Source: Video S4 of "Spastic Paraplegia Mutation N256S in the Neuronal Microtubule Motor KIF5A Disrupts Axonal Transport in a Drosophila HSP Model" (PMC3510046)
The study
The authors built a Drosophila model of hereditary spastic paraplegia type 10 by expressing kinesin heavy chain (Khc), normal or carrying the N262S mutation, in motoneurons, and examine axons, synapses and movement of the larvae.

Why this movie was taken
It is the control (D42-Gal4 crossed to w1118, no added Khc) for a set filmed the same way with normal, mutant, or both forms of Khc. It shows a segmental nerve in a living, anaesthetised larva raised at 29°C. Mitochondria in motoneurons carry mito-GFP; the black-blue-purple-red colours are probably a false-colour scale of GFP intensity (not stated). Single panel. By the methods, mitochondria in a 20 µm stretch of nerve were bleached before filming, so that ones entering it are easier to see; where this stretch lies in the frame is not marked, nor is the direction of the cell body. Confocal stacks of 10 planes were taken about every 4.3 s (100 stacks in 426 s); one stack per movie frame is likely but not stated. Playback 15 fps. No clock or scale bar.

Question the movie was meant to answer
Do mitochondria move along the nerve of a control larva, in which directions, how many and how fast?

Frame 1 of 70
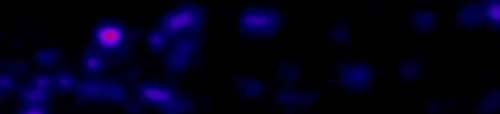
A larval segmental nerve bundles motor and sensory axons, and D42-Gal4 labels mitochondria with mito-GFP in the motoneurons, so each spot is one mitochondrion or an unresolved cluster inside a motor axon. Axons are unlabelled, so their borders can't be seen. From other work, axonal microtubules point plus ends toward the synapse. Kinesin-1, whose motor subunit is Khc, carries mitochondria outward through the Milton–Miro adaptors, and dynein brings them back, while many stay docked at any moment. This traffic supplies ATP production and calcium buffering to terminals far from the cell body. With only endogenous Khc, this larva gives the baseline against which N262S is judged.

At the start, mitochondria are unevenly spread: one end of the stretch holds many, including a very bright compact one and several elongated along the nerve, while the rest holds fewer, mostly dim ones. The sparse part is probably the bleached zone, dimmed rather than emptied of organelles, although patchy distribution or axons leaving focus could look similar. In the close-up, labelled mitochondria border a nearly dark gap where newcomers should stand out. A single frame cannot separate moving from docked mitochondria, and without knowing where the cell body lies, coming movement cannot be called anterograde or retrograde.

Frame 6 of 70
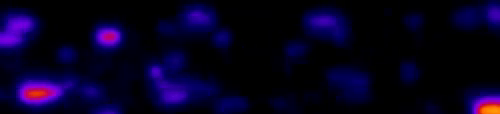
Control motor axons are already carrying mitochondria along the nerve. Most of the clear runs head from the crowded end toward the sparse one: a small mitochondrion moves steadily past the very bright compact one, and a larger one, still at first, sets off and keeps going. Others stay put, including the bright compact one and several dim ones in the sparse stretch, so the nerve is not sliding as a whole. Docked and moving mitochondria coexist, probably in different axons or held by different anchors.

A very bright elongated mitochondrion or cluster also enters at the crowded end and speeds up. At the opposite end an even brighter one appears only in the latest frame, perhaps arriving the other way. Bright newcomers at both ends suggest that the bleached zone may fill most of the view, not just the sparse part. A shared direction fits one motor type dominating these runs, but whether it is kinesin-1 or dynein remains unknown.

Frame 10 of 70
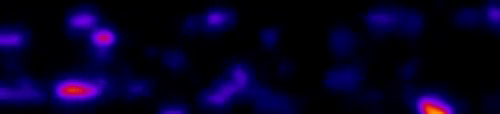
Transport in these control motor axons is now clearly bidirectional. The very bright mitochondrion or cluster at the sparse end, whose arrival was uncertain before, stalls with a slight backstep, then runs toward the crowded end, faster in each of the last two steps. Because axonal microtubules share one polarity, opposite runs imply that both kinesin-1 and dynein are probably at work, though which serves which direction remains unknown.

Most traffic still heads the other way, but each mitochondrion keeps its own pace. One near the crowded end moves steadily, catching up with the docked compact one; the very bright elongated one slows; a dim one pauses, then sets off and speeds up. Such stop-and-go probably reflects changing motor engagement and anchoring.

A small mitochondrion also seems to catch a larger moving cluster, which changes shape as it advances. They may be passing in neighbouring axons, so fusion cannot be inferred. Several docked mitochondria hold position, so these are real runs rather than nerve drift.

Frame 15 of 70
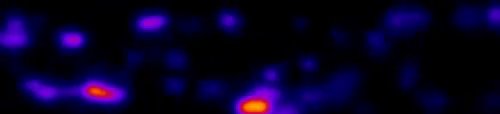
A docked mitochondrion has been released. The bright compact one holds still, then moves backward toward the crowded end, faster by the last step, so its anchoring was only temporary. It leaves as the mitochondrion that had been creeping up passes alongside and speeds off the opposite way. Being dragged along is unlikely given the opposite directions; each probably switched its own motor balance, perhaps in separate axons.

The brightest mitochondrion or cluster continues its long run toward the crowded end, gaining speed until it meets the slower oncoming group, where its last step shortens. That could be a motor pause or local crowding. From that group, a small mitochondrion emerges ahead and moves on alone, which favours passing over the fusion considered earlier, though fission is possible.

Forward traffic remains more frequent: several dim mitochondria advance, but one slows almost to a stop and the very bright elongated one only inches along. Other dim ones stay docked, so control axons keep mixing runs, pauses and anchoring.

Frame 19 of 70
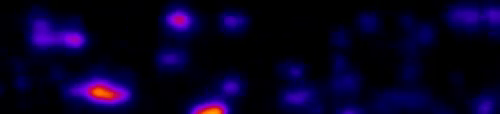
Control motor axons keep bidirectional traffic going, but long runs are breaking up into pauses. The mitochondrion that had sped past the released compact one makes one more large step, then parks, while the compact one has already halted after its short backward move. Both probably lost productive motor engagement or were caught by an anchor.

The brightest mitochondrion or cluster clears the oncoming group and continues toward the crowded end, nearly stalling before creeping on. A small mitochondrion emerges beside it and heads the opposite way, probably one of the dim ones it met, again favouring passing over fusion. Elsewhere, a mitochondrion catches up with the stalled, very bright elongated one until their signals merge; overlap in neighbouring axons, queuing or fusion would look alike here.

Traffic toward the sparse end still dominates, with several dim mitochondria and a larger cluster advancing, and one speeding up. Another mitochondrion enters from that end and moves inward, so the minority direction does not rest on the brightest one alone.

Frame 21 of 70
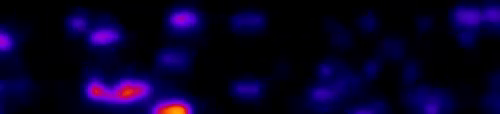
Mitochondria in these control motor axons switch between pausing and running independently of one another, even when they sit close together. The merged, very bright elongated signal now resolves into two: the leading part runs toward the sparse end while the trailing part lags. This favours two organelles that overlapped or queued over stable fusion, although fission would look similar. Near the crowded end, a second cluster separates into a small and a larger mitochondrion, both heading the same way. A bright one also appears at that edge and then barely moves; it may be an arrival or a piece of the cluster that ran backward.

The brightest mitochondrion or cluster, creeping before, accelerates toward the crowded end, so its near-stall was a pause rather than lasting capture. Several dim ones advance the opposite way, some speeding up, and keep that direction dominant. A bright compact one and a dim neighbour stay almost fixed, probably anchored.

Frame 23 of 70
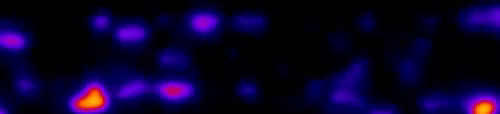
Opposing traffic in these control motor axons continues, and a second strong carrier joins the minority direction. A very bright mitochondrion or cluster enters from the sparse end, then inches inward. The brightest one, already heading that way, makes a long run and then a shorter step that ends overlapping the lagging part of the former pair. As before, crowding, a motor pause or chance overlap in separate axons would look alike. The pair's leading part speeds up the other way, leaving a fainter mitochondrion between them, possibly a hidden follower.

The bright compact mitochondrion I took as anchored now sets off toward the sparse end, so its hold was brief. Two near the crowded end advance steadily side by side, and the edge one creeps inward, favouring an arrival.

A dim signal seems to split: one part stays docked while a small mitochondrion probably runs ahead. That suggests separate organelles under separate motor control, though fission is possible. Other dim ones remain fixed, arguing against nerve drift.

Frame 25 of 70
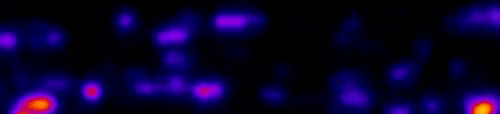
Two opposing carriers in these control motor axons pass and separate. The brightest mitochondrion or cluster draws away from the lagging part of the former pair and makes a much longer step toward the crowded end, leaving that compact mitochondrion almost where it was. Both emerge distinct, which favours overlap over fusion; the slowdown at the meeting fits crowding or a motor pause. The brightest now overlaps a newcomer that has just entered at the crowded edge on the same flank of the nerve. The earlier edge mitochondrion, on the other flank, slips back slightly while a dimmer one emerges ahead of it and runs inward.

The pair's leading part keeps heading toward the sparse end, and the faint signal behind it resolves into two dim mitochondria advancing in the same direction, supporting hidden followers.

Near them, an elongated mitochondrion speeds up past a docked dim one, while the recently released compact one closes on its fixed neighbour. Another dim one stays put for one step, then sets off. The very bright arrival at the sparse end has stalled, so direction and pace still seem set organelle by organelle, probably by local motor engagement and anchoring.

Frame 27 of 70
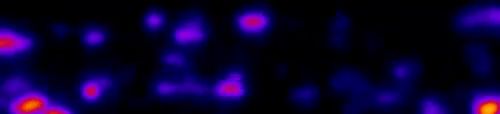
Mitochondria in these control motor axons keep passing one another and then separating. The brightest mitochondrion or cluster hardly advances while it overlaps the edge mitochondrion, then resumes toward the crowded end. A bright mitochondrion, probably the same edge one, emerges on its far side, heading toward the sparse end. This second slowdown at a meeting fits crowding or a motor pause, and the separation again argues against lasting fusion.

A dim mitochondrion also slips past the docked compact one without dislodging it, which suggests separate axons or at least separate anchoring. One hidden follower outruns its companion and catches the pair's leading part, while the recently released compact mitochondrion now overlaps its fixed neighbour.

Traffic toward the sparse end still dominates, replenished by a bright arrival at the crowded end. Its pace stays uneven: two mitochondria near that end take a sizeable step and then almost stop, while another advances steadily. The very bright arrival at the sparse end remains nearly stationary, probably paused or anchored.

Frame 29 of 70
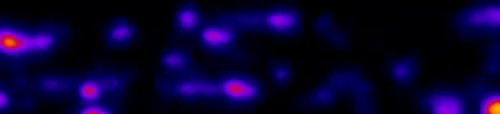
The brightest carrier has nearly finished its crossing: after separating from the edge mitochondrion, it takes a large step to the crowded end and almost leaves the view, with only a weaker signal at the border, perhaps its tail. The edge mitochondrion runs the opposite way, then slows beside the docked compact one, which still holds. Both regain pace after meeting, again favouring passing over lasting fusion.

The recently released compact mitochondrion of the opposite flank pulls clear of the fixed neighbour it had overlapped, leaving that neighbour in place and so probably still anchored. The follower that caught the former pair's leading part now overtakes it, slowing after one long step while the leader barely moves. At the crowded end, the bright arrival resolves into a trailing and a dimmer leading part. The leading part may be the mitochondrion that had long waited at that edge, joined by a brighter newcomer.

The minority direction also has a modest member: a dim mitochondrion in the sparse stretch, nearly still before, runs toward the crowded end in fairly even steps. The very bright arrival at the sparse end edges back outward, possibly a reversal from shifting motor balance. Nearby, a dim mitochondrion catches up and merges in signal with another; overlap or queuing is as likely as fusion.

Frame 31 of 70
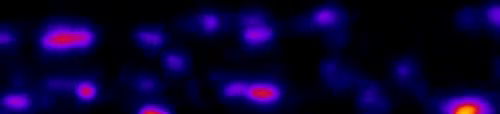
Control motor axons are in a burst of forward transport, while the minority direction persists. At the crowded end, the leading and trailing parts of the bright arrival both speed up toward the sparse end, the rear one faster, until they nearly join; another mitochondrion enters behind them. The edge mitochondrion leaves the docked compact one and accelerates, and the former pair's leading part also quickens while its follower closes in. Several others roughly double their step, so skipped time between frames may contribute; steady movers and the fixed dim ones argue against nerve drift.

The very bright arrival at the sparse end, which I suggested might be reversing, barely moves and then runs inward again, so that retreat was brief. An outward-moving mitochondrion reaches it and their signals overlap, probably passing in separate axons, though fusion can't be excluded.

The weak signal I read as the brightest carrier's tail moves inward, so it is more likely a new arrival, though a reversing fragment is possible.

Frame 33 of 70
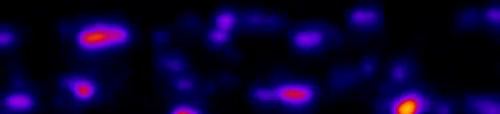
The very bright arrival at the sparse end breaks out of its long stall and runs toward the crowded end, making one large step and then a much shorter one. Its motors probably engaged productively, then met resistance or paused. A dim mitochondrion now lies on its far side, probably the outward-moving one it overlapped, so passing again looks likelier than fusion.

Forward traffic stays brisk, with speed still set organelle by organelle. The two-part arrival at the crowded end now travels as one elongated signal and accelerates, so its parts are overlapping, tethered or fused. Ahead of it, a fast mitochondrion draws alongside a slowing one. The former pair's leading part steps ahead and then slows, letting its follower gain. Because some quicken while others slow over the same step, skipped time cannot explain every change.

The docked compact mitochondrion holds as a dim one reaches it and stalls alongside, possibly sharing an anchoring site. The newcomer at the crowded edge scarcely advances.

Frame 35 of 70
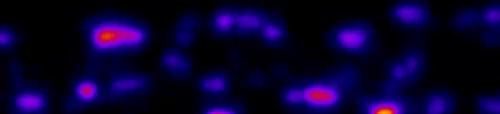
Mitochondria in these control motor axons leave stalled neighbours behind, so being held at one place does not stop the next organelle. Near the crowded end, a dim elongated mitochondrion passes a bright compact one that hardly moves. Farther along, one of a close pair makes two long, nearly equal steps away from its fixed partner, and toward the sparse end another dim mitochondrion overlaps a docked one and emerges ahead. The shared anchoring site I suggested therefore held both organelles only briefly, if at all.

Two others toward the sparse end run steadily, and two in mid-stretch barely move before making a large step. The former pair's leader slows and its follower gains. The elongated two-part signal now advances slowly without separating, so tethering or fusion remains possible.

In the minority direction, the very bright carrier keeps moving toward the crowded end in modest, even steps while slipping partly out of the imaged area, so its last short step was a slowing rather than a renewed stall.

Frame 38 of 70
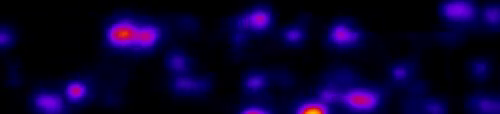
Opposing carriers in these control motor axons cross without slowing each other. The very bright carrier running toward the crowded end stalls for one step, then makes two large ones. Midway it overlaps the former pair's leader, which keeps advancing and gains pace, and both emerge distinct. Crowding therefore need not explain the earlier slowdowns at meetings; motor pauses remain plausible, and separate axons would explain the free passage.

The minority direction gains probable reversals. A bright mitochondrion in mid-stretch advances, pauses, then jumps backward, although crossing organelles could look similar. Near the crowded end, the compact one edges backward as another approaches it from behind. Shifting dynein–kinesin balance would explain both.

The two-part arrival resolves into two lobes that advance slowly at nearly constant spacing, favouring linked or queued organelles over complete fusion. The close pair in mid-stretch swaps roles: the runner that had left takes one more step and nearly halts, while its formerly fixed partner sets off behind it. Its anchoring was therefore temporary. Elsewhere a dim elongated mitochondrion passes a docked one that does not shift, so the nerve is not drifting.

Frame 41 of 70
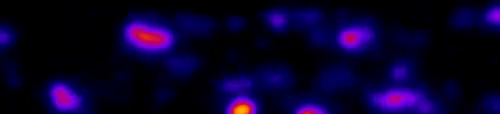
Opposing carriers keep slipping past each other in these control motor axons. The very bright carrier running toward the crowded end briefly forms one signal with an oncoming mitochondrion, brighter than either, then both separate and continue their ways. The carrier speeds up through the meeting and stops only afterward, so a motor pause or anchor explains its halt better than collision with that organelle.

Near the crowded end, the compact mitochondrion keeps running backward while its neighbour passes forward, strengthening the case for its reversal. The backward jump in mid-stretch was brief at most: that mitochondrion creeps forward again and then holds, while the runner from the close pair makes a long step, catches up with it and merges in signal. Queuing, overlap in neighbouring axons or fusion would look alike.

Forward runs still change pace individually. The former pair's leader slows and its follower catches up, while a dim elongated mitochondrion accelerates. The two-part arrival quickens as its lobes blend, reopening fusion, though closer overlap would look alike. Two dim mitochondria remain docked.

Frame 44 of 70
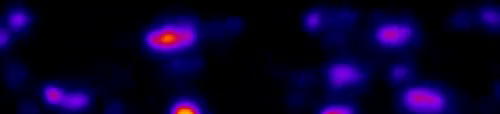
The very bright carrier running toward the crowded end was only paused: it barely creeps on for one step, then makes two large ones, leaving the oncoming mitochondrion it met well behind. Resuming in the same direction points to a brief loss of motor drive or temporary anchoring.

Several forward mitochondria, including that oncoming one, take one larger step and then shorter ones. Uneven time between frames may contribute, but the carrier's opposite rhythm and a fixed dim mitochondrion rule out a general change in pace or nerve drift. The runner and the mid-stretch mitochondrion it caught advance as one signal. The dim elongated one runs farthest, passing or merging in signal with one dim mitochondrion, then covering another.

The two-part arrival separates into lobes again, which weakens complete fusion; its front nearly stops while its rear closes in. Near the crowded end, the compact mitochondrion and the neighbour that met it coming forward now lie apart on opposite sides, so they passed each other, and both barely move: the compact one's backward run has stalled. A newcomer enters past a stationary mitochondrion at that edge, keeping forward traffic supplied.

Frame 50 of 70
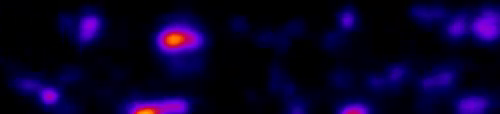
The very bright carrier bound for the crowded end stops again in these control motor axons, then makes a long run as an oncoming mitochondrion clears it. Because it stalled before they met, collision is an unlikely cause; a motor pause or temporary anchor fits better.

The oncoming organelle is the neighbour that passed the compact mitochondrion. It runs off toward the sparse end while the compact one stays near its old place, so they were separate organelles that met in passing. The two-part arrival scarcely advances as its lobes blend, so it is now stalled.

Forward runs remain independent. The newcomer leaves the crowded end, while a small mitochondrion in mid-stretch moves, then halts, and another, long paused, sets off. The merged pair from mid-stretch slows, then parts: its front jumps onto a docked organelle at the sparse edge and a smaller signal stays behind, each about as bright as one member was before they met. They thus travelled together for several frames as a queue, a tethered pair or a transient fusion. A dim one passes another docked organelle, showing again that anchoring need not block traffic.

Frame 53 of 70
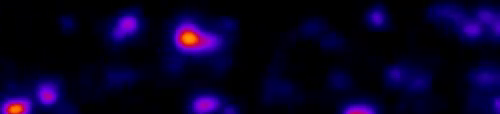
The very bright carrier completes its crossing to the crowded end of these control motor axons. It makes two long, nearly equal steps, its largest in the movie, passes the small mitochondrion docked there without shifting it, then halts and edges slightly backward. The steady run suggests sustained motor engagement, and the stop a fresh pause or competing motor activity. A much dimmer mitochondrion in mid-stretch runs the same way in three steps, so minority-direction transport is not confined to bright carriers.

Forward traffic accelerates in several places. The front member of the former compact pair, the newcomer and a mitochondrion in mid-stretch each creep before taking a longer step. A dim one near the crowded end slows over that same step, so uneven frame timing is not the whole explanation.

The two-part arrival leaves its stall and advances modestly as its lobes become distinct again, favouring linked or queued organelles over complete fusion. Toward the sparse end, a dim mitochondrion catches a nearly fixed one, overlaps it and probably emerges ahead. Another leaves the view there, while the bright edge signal weakens and resolves into smaller parts, consistent with a departing organelle.

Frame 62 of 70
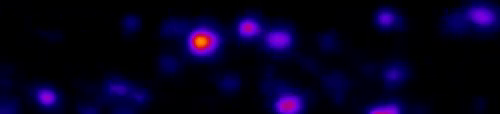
The two-part arrival comes apart in these control motor axons, so its lobes were probably separate organelles travelling close together rather than one fused mitochondrion. The newcomer from the crowded end catches the very bright rear lobe, passes it without dislodging it, and draws level with the front lobe. The front lobe then speeds away toward the sparse end while the rear scarcely moves. Fission remains possible, but a brief queue or tether fits their long, near-constant spacing. The newcomer stops in the last step as the front lobe keeps running, so the two are not carried together.

The very bright carrier ends its pause and leaves through the crowded end early in this interval. No bright runner remains in the minority direction, but weak ones do. The dim one from mid-stretch appears to slip past the front member of the former compact pair before fading, and a very faint one emerges behind the two-part arrival and runs toward the crowded end, slowing near that edge. Forward traffic continues in bursts: the front member of the former compact pair alternates long and short steps, a long-paused dim mitochondrion sets off, and dim newcomers advance. Two docked mitochondria hold position, so nerve drift is not responsible.

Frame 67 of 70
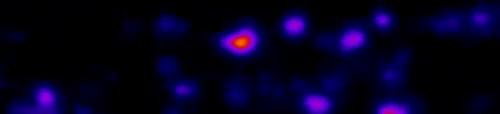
The very bright rear lobe, which scarcely moved while others left it, now runs: it holds for two steps, then advances toward the sparse end in three nearly even ones. It kept its cargo brightness throughout, so its stall was probably a temporary anchor or loss of motor drive. The newcomer also resumes and gains pace, while the front lobe slows, then quickens. The three stay separate and change speed at different moments, supporting separate organelles with individually regulated motors.

Two dim mitochondria that had overlapped also part. The leader runs much faster until it reaches a docked dim one, while its companion follows at a steadier pace. The front member of the former compact pair barely moves, then makes one long step.

Several docked mitochondria stay put, so the nerve is not drifting. The very faint runner keeps creeping toward the crowded end and has almost reached the edge, so minority-direction traffic continues, though now only with a bleached, small or defocused organelle.

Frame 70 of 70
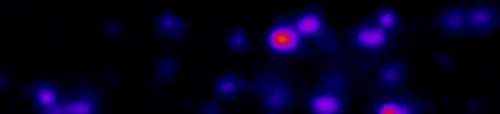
The very bright rear lobe's run proves short: it makes one long step, a shorter one, then stops just behind the newcomer, which had already halted. The run uncovers a dim mitochondrion that creeps slightly; the lobe dimmed as the two parted, so it probably lay beneath it. The front lobe keeps advancing and briefly looks double, suggesting two overlapping organelles, though fission is possible. Motor engagement or anchoring thus still seems to differ among neighbours.

Three dim mitochondria advance toward the sparse end in shortening steps, while near the crowded end a brighter one slides past a docked neighbour onto a dim one. The faint runner that had almost reached the edge is gone. A second faint signal, farther in, holds and then jumps toward the crowded end, so minority-direction traffic probably continues.

Overall, these control motor axons sustain bidirectional transport, biased toward the sparse end and broken by pauses, with some organelles staying docked. The crowded end has largely emptied while the sparse stretch has gained label, as a one-sided flow would do. Absolute speeds cannot be given without a scale, nor can anterograde and retrograde, and so the roles of kinesin-1 and dynein, be assigned.

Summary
In control motor axons, mito-GFP mitochondria alternate between motor-driven runs, pauses and anchoring, as expected for organelles that supply distant synapses with ATP and calcium buffering. Times assume one 4.3 s stack per frame, which is not stated; the 70 frames would then span about 5 min. At 0 s, many mitochondria lie at one end and few, mostly dim ones, at the other. By 20 s (frame 6) several run toward the sparse end, the main direction throughout; this flow is briskest around frames 29–36 and slower after about frame 40. The brightest carrier runs the opposite way and leaves by about 115 s (frame 28). A second enters near 90 s (frame 22), stalls, crosses the nerve in bursts and leaves by about 235 s (frame 55). A two-part arrival travels as a close pair from about 120 s, then separates by 260 s. By 300 s bright mitochondria occupy the formerly sparse stretch and the crowded end has largely emptied, so transport has redistributed labelled organelles. Some mitochondria remain docked, which rules out nerve drift.

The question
The movie answers partly. Control mitochondria clearly move, and in both directions. "How many" is approximate: about twenty crossings of the middle of the view go toward the sparse end against about three the other way (the two bright carriers and one dim runner, frames 49–57). A few more dim or faint ones run the minority way without crossing the middle (frames 23–29 and 57–67). Merging, hidden and defocused organelles can add or hide crossings. "How fast" remains open in absolute units, because there is no scale and frame timing is uncertain. Anterograde and retrograde cannot be assigned without the cell body's position; published mean speeds in larval motor axons, 0.23 and 0.28 µm/s (PMC4705540), are too close to tell them apart. Among the companion films, extra normal Khc also gives busy traffic with a strong one-way bias, while N262S, alone or with normal Khc, leaves far fewer runners. That fits the authors' captions, which report reduced flux but not velocity both ways. One nerve per film cannot establish it.

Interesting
1. The two strong minority-direction carriers are the brightest objects and, between pauses, typically step at least twice as far per frame as opposing runners (frames 9–52). Dim minority runners are slower, so brightness or size, not direction alone, may go with speed. Confidence is low, from few organelles. Test: kymographs without bleaching, with the cell body's direction marked, plus dynein or Khc knockdown.

2. Some mitochondria travel as one signal and then part: the two-part arrival (frames 29–62) and a mid-stretch pair (frames 41–50) whose members regain roughly their former brightness. A tether, a queue or transient fusion would fit; brief fusion and fission between moving and stationary mitochondria is known in these axons (PMC4705540). Confidence is moderate that they end up separate, low on why. Test: photoactivate one member's matrix GFP to see whether it spreads, with axon membranes labelled.

3. Docked mitochondria rarely block others, and carriers often pause away from meetings (frames 35–53). One compact mitochondrion even creeps backward past an oncoming neighbour, then holds (frames 35–44). This suggests organelle-specific anchoring or separate axons. Confidence is moderate for free passage, low for mechanism. Test: label single axons, map stop sites against chance, and disrupt Miro's calcium-binding EF-hands.

